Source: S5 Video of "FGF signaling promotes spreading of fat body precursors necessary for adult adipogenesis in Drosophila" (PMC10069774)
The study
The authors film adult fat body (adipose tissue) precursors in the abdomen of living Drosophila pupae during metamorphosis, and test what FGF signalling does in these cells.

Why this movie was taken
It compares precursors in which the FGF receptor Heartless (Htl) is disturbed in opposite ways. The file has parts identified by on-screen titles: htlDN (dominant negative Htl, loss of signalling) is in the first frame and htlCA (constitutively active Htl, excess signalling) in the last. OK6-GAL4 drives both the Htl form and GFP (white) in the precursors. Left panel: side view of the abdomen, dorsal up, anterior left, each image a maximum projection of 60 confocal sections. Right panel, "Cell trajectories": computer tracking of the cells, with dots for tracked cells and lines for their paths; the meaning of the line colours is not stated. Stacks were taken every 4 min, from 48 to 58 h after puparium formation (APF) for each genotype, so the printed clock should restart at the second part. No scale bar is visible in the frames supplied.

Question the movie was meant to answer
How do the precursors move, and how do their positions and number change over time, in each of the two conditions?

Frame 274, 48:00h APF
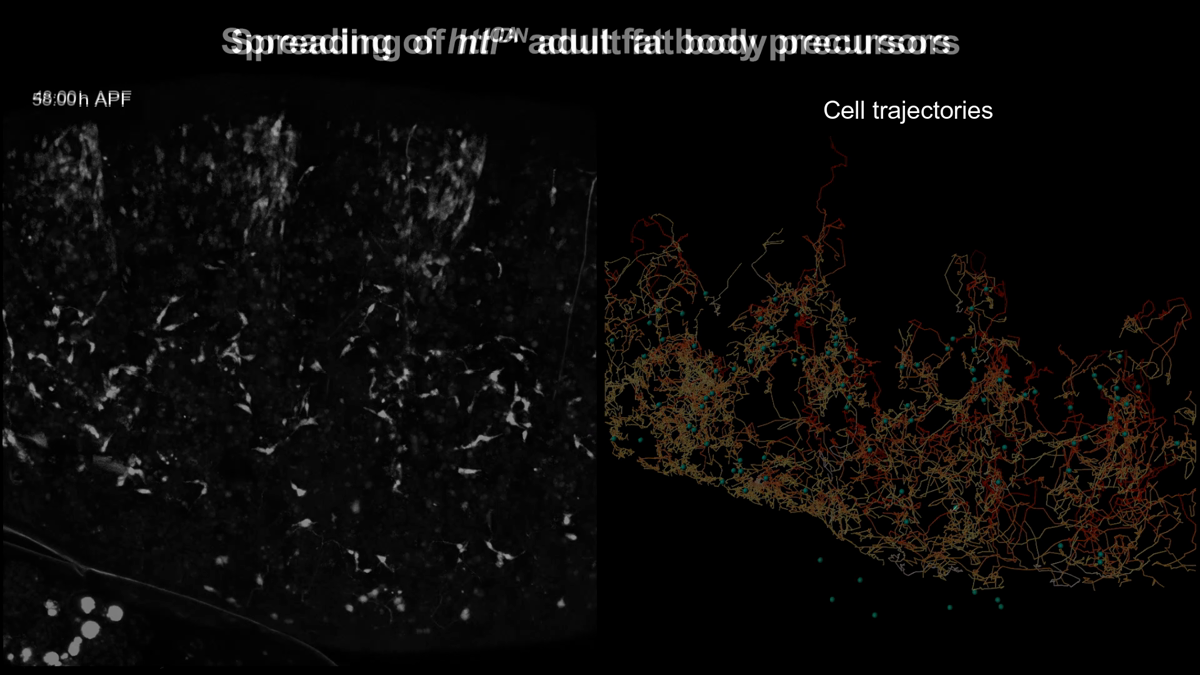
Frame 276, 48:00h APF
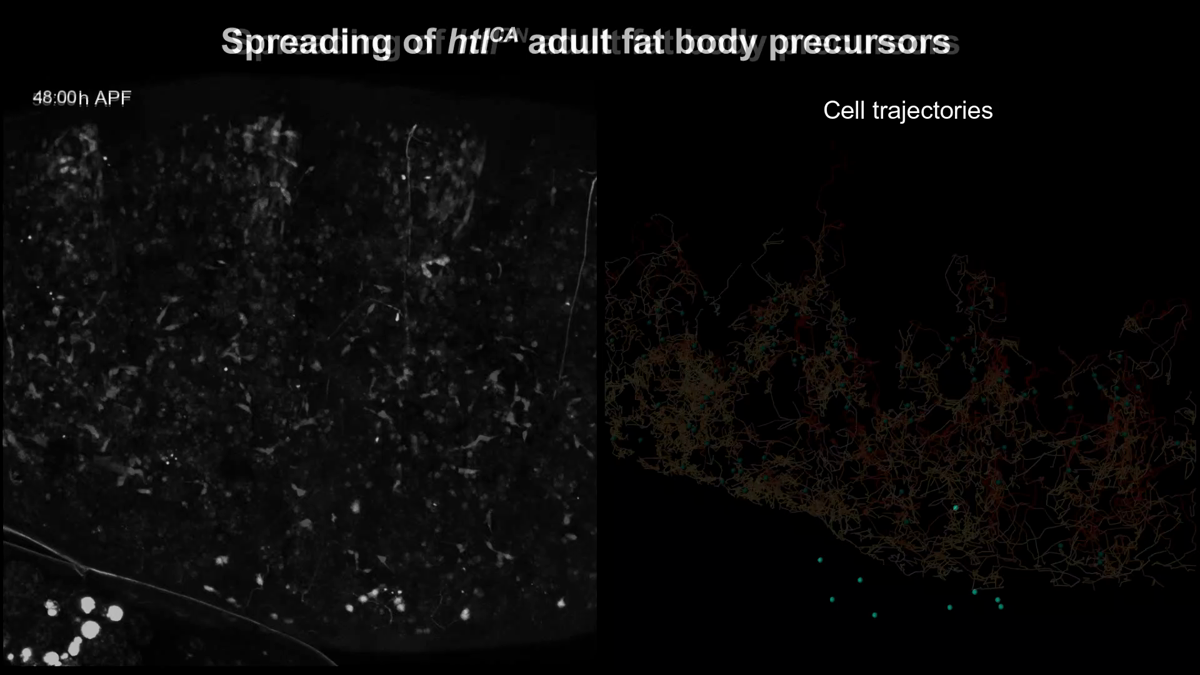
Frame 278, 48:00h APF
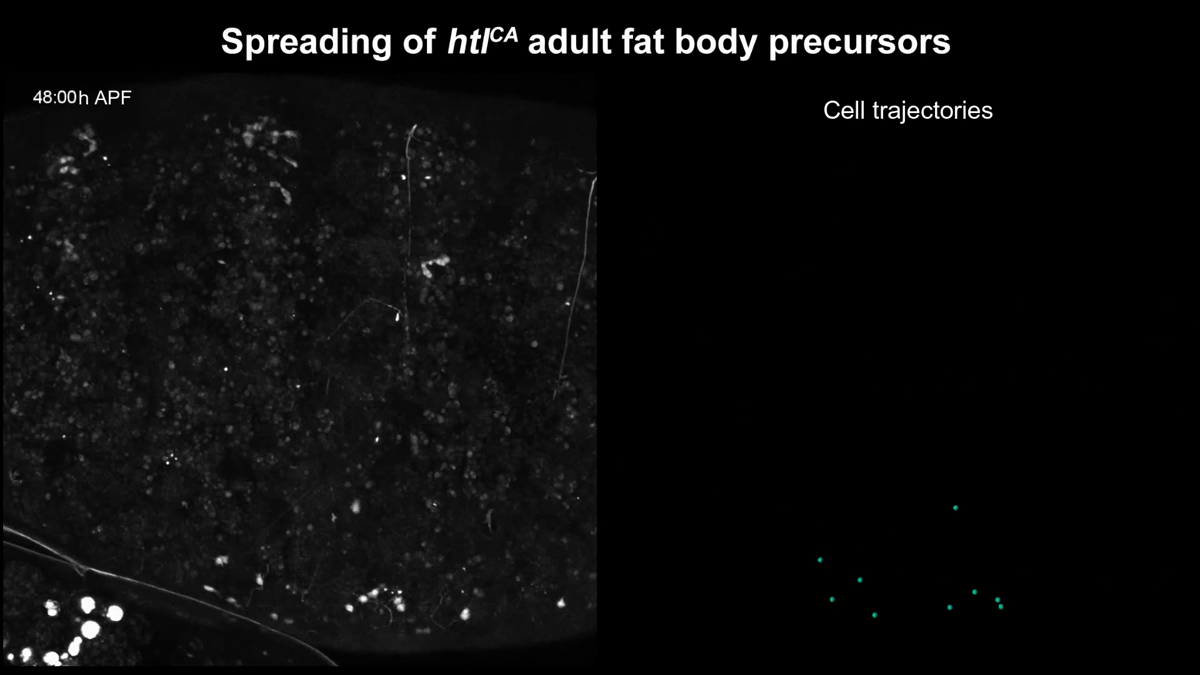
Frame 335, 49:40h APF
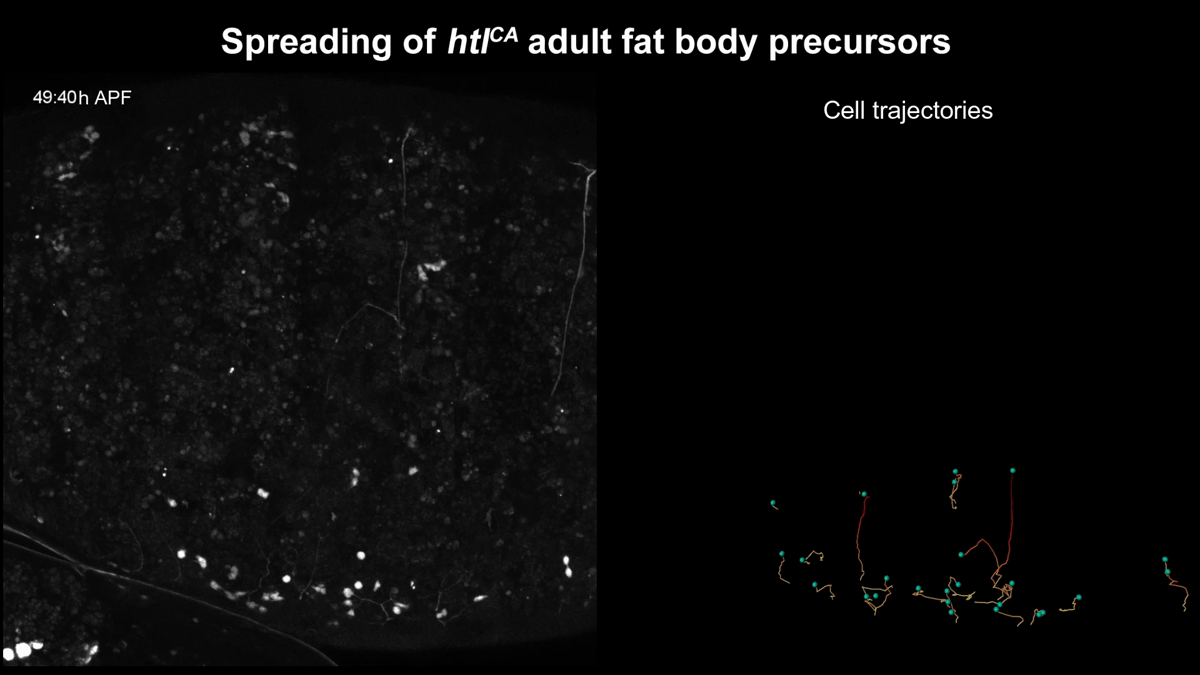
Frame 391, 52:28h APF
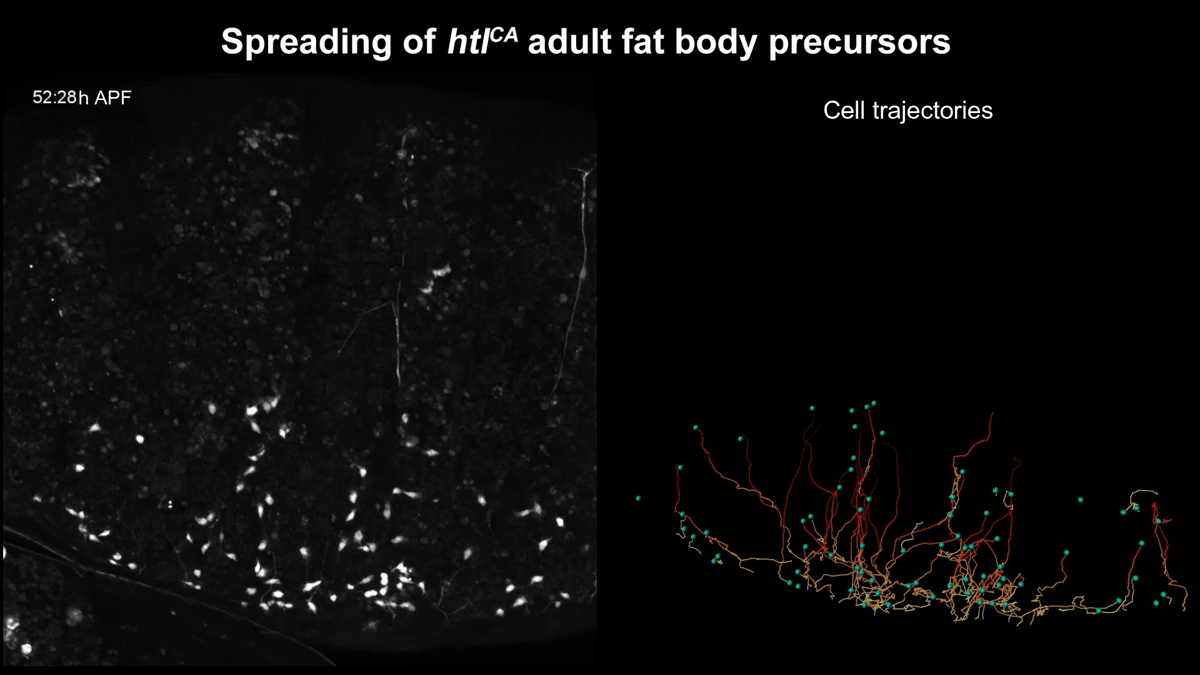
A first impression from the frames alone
Excess Heartless signalling may delay the precursors' release, followed by outward streaming. Frames: at 48:00 only nine cells are tracked, with a few similar unmarked cells, nearly all ventral. By 52:28-52:48 many cells climb dorsally in streams. At 48:00 the htlDN animal already fills the ventrolateral abdomen. Inference: active receptor may hold cells at their ventral origin until another cue overrides it, so the defect could be one of timing rather than motility. This runs against a simple 'more FGF, more spreading' rule. Poor early proliferation, poor survival or a single slow animal could look the same.

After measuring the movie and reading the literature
Overactive FGF receptor: fat precursors arrive half a day late
In the one filmed fly pupa whose fat-cell precursors carry an always-on FGF receptor, the cells reach the side of the abdomen about 12 hours later and in smaller numbers than in the one filmed normal pupa, and then climb at a similar net pace; why they are late was not filmed.

What could not be tested comes first. There is one htlCA pupa, no htlCA film before 48 h, none of its ventral midline, and no wild-type lateral film at the same clock time. The cause of the delay and its generality are open.

Adult fat precursors enter the fly abdomen from the thorax at about 15 h after pupariation, gather ventrally and climb the flanks from about 35 h. The first reader noticed that the htlCA flank is nearly empty at 48 h and fills later.

That is correct. Nine cells are tracked at 48:00, 40 at 51:00, 86 at 53:00 and 121 at 58:00; raw images agree. htlDN is populated at 48 h but is itself mutant. The better control is the wild-type lateral recording of S3, 35-45 h. Median heights above the ventral margin nearly overlie htlCA at 48-58 h: 12.2 and 13.0 µm/h over seven hours, best-fit lag 11-12 h. At 48 h wild-type cells are already dorsolateral.

Some measurements oppose a simple shift. htlCA numbers grow about half as fast and end at 121 against 251; its leading cells climb faster than wild type; its median stalls after eight hours.

Is the whole pupa late? Not by 12 h, it seems. Dorsal bands brighten from about 54 h in htlCA and 55 h in htlDN, with no such rise in dorsal signal in wild type by 45 h. However, wild-type boundary lines appear by 50-53 h in dorsal view, so both mutants could be 1-3 h behind. A bright lower-left corner fades early in htlCA at 48 h as in wild type at 35 h, which would favour a young pupa. The bands are unidentified and may express the driver.

The source paper shows the phenomenon without discussing it: Fig 6B has these images and Fig 6F plots htlCA numbers from about 8 to 100. It explains htlCA by lower speed and weaker dorsal bias at 52-54 h, three recordings per genotype, and spreading 'at a slower pace'. My linked speeds failed to reproduce Fig 6E, so I do not dispute it. What is left as new is the offset, in one animal.

Active receptor holding cells at the midline is not shown. Slower travel since 15 h alone would delay entry to about 44 h by simple scaling, and weak expansion would thin the flow; both are likelier. Papers opened concern Htl gain of function in embryonic patterning or loss in migration. The decisive test is several htlCA and control siblings filmed ventrally from 15 to 48 h with counts, then compared at equal spreading stage.

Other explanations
Causes, with shares: 1) Cumulative slow or poorly directed migration since thoracic arrival (0.40). For: htlCA about 0.8 vs WT about 1.15 µm/min (Fig 6E); scaling the WT 15-to-35 h journey gives about 44 h, so modest loss of direction would reach 48 h (my arithmetic, not tested). Against: net median climb in this pupa is not slower than WT at equal stage. 2) Too few cells from poor expansion or survival, delaying dispersal (0.27). For: 121 vs 251 dots and slower growth; Fig 6F about 8 to 100 vs 175 to 550. Against: normal adult coverage; the leading cells are also about 12 h late. 3) Young or mis-staged pupa (0.13). For: one animal; lower-left bright corner fades early in htlCA at 48 h and WT at 35 h; mutant bands 1-3 h behind WT lines. Against: bands on time to within hours. 4) Midline retention by active receptor, then release (0.10). For: a ventral row persists while some cells climb. Against: WT shows the same at 35 h; no midline view. 5) View angle, faint GFP or tracking artefact (0.05). Against: raw frames agree; body outline at similar height. Unspecified 0.05.

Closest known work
PMC10069774 (source, opened): the nearest; same animal and images, explains htlCA by slower and less directed migration. What is left as new: the roughly 12 h offset, in one pupa, with WT-like net median climb afterwards. PMC8266908 (opened, selected passages): active Htl in embryonic mesoderm; htl-lambda gives small, non-lethal patterning changes, Opto-htl does not expand mesodermal cells early; no delay of spreading reported in the passages read. PMC3634451 (review, opened, selected passages): Htl ligands guide migration; visceral mesoderm cells without ligand stray and slow; loss, not gain. PMC5769643 (opened; only abstract and start of introduction returned): loss of Htl reduces testis myoblast amount and muscle migration. PMC7190187 (search abstract only): Htl overexpression partly rescues adult myoblast phenotypes; no migration timing.

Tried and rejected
Whole-flank blob counts (dim dorsal texture inflates htlCA and WT). Linked-dot speeds as a check of Fig 6E (duplicate frames, occlusion, density bias; failed positive control). Lower-left corner as stage marker (fades early in WT at 35 h and htlCA at 48 h; would favour a young pupa, cause undecided). Brightness comparison of htlDN with htlCA (htlDN black level clipped). Body roll hiding cells (outline at similar height). A pure time shift of cell number (rejected: slower growth in htlCA).

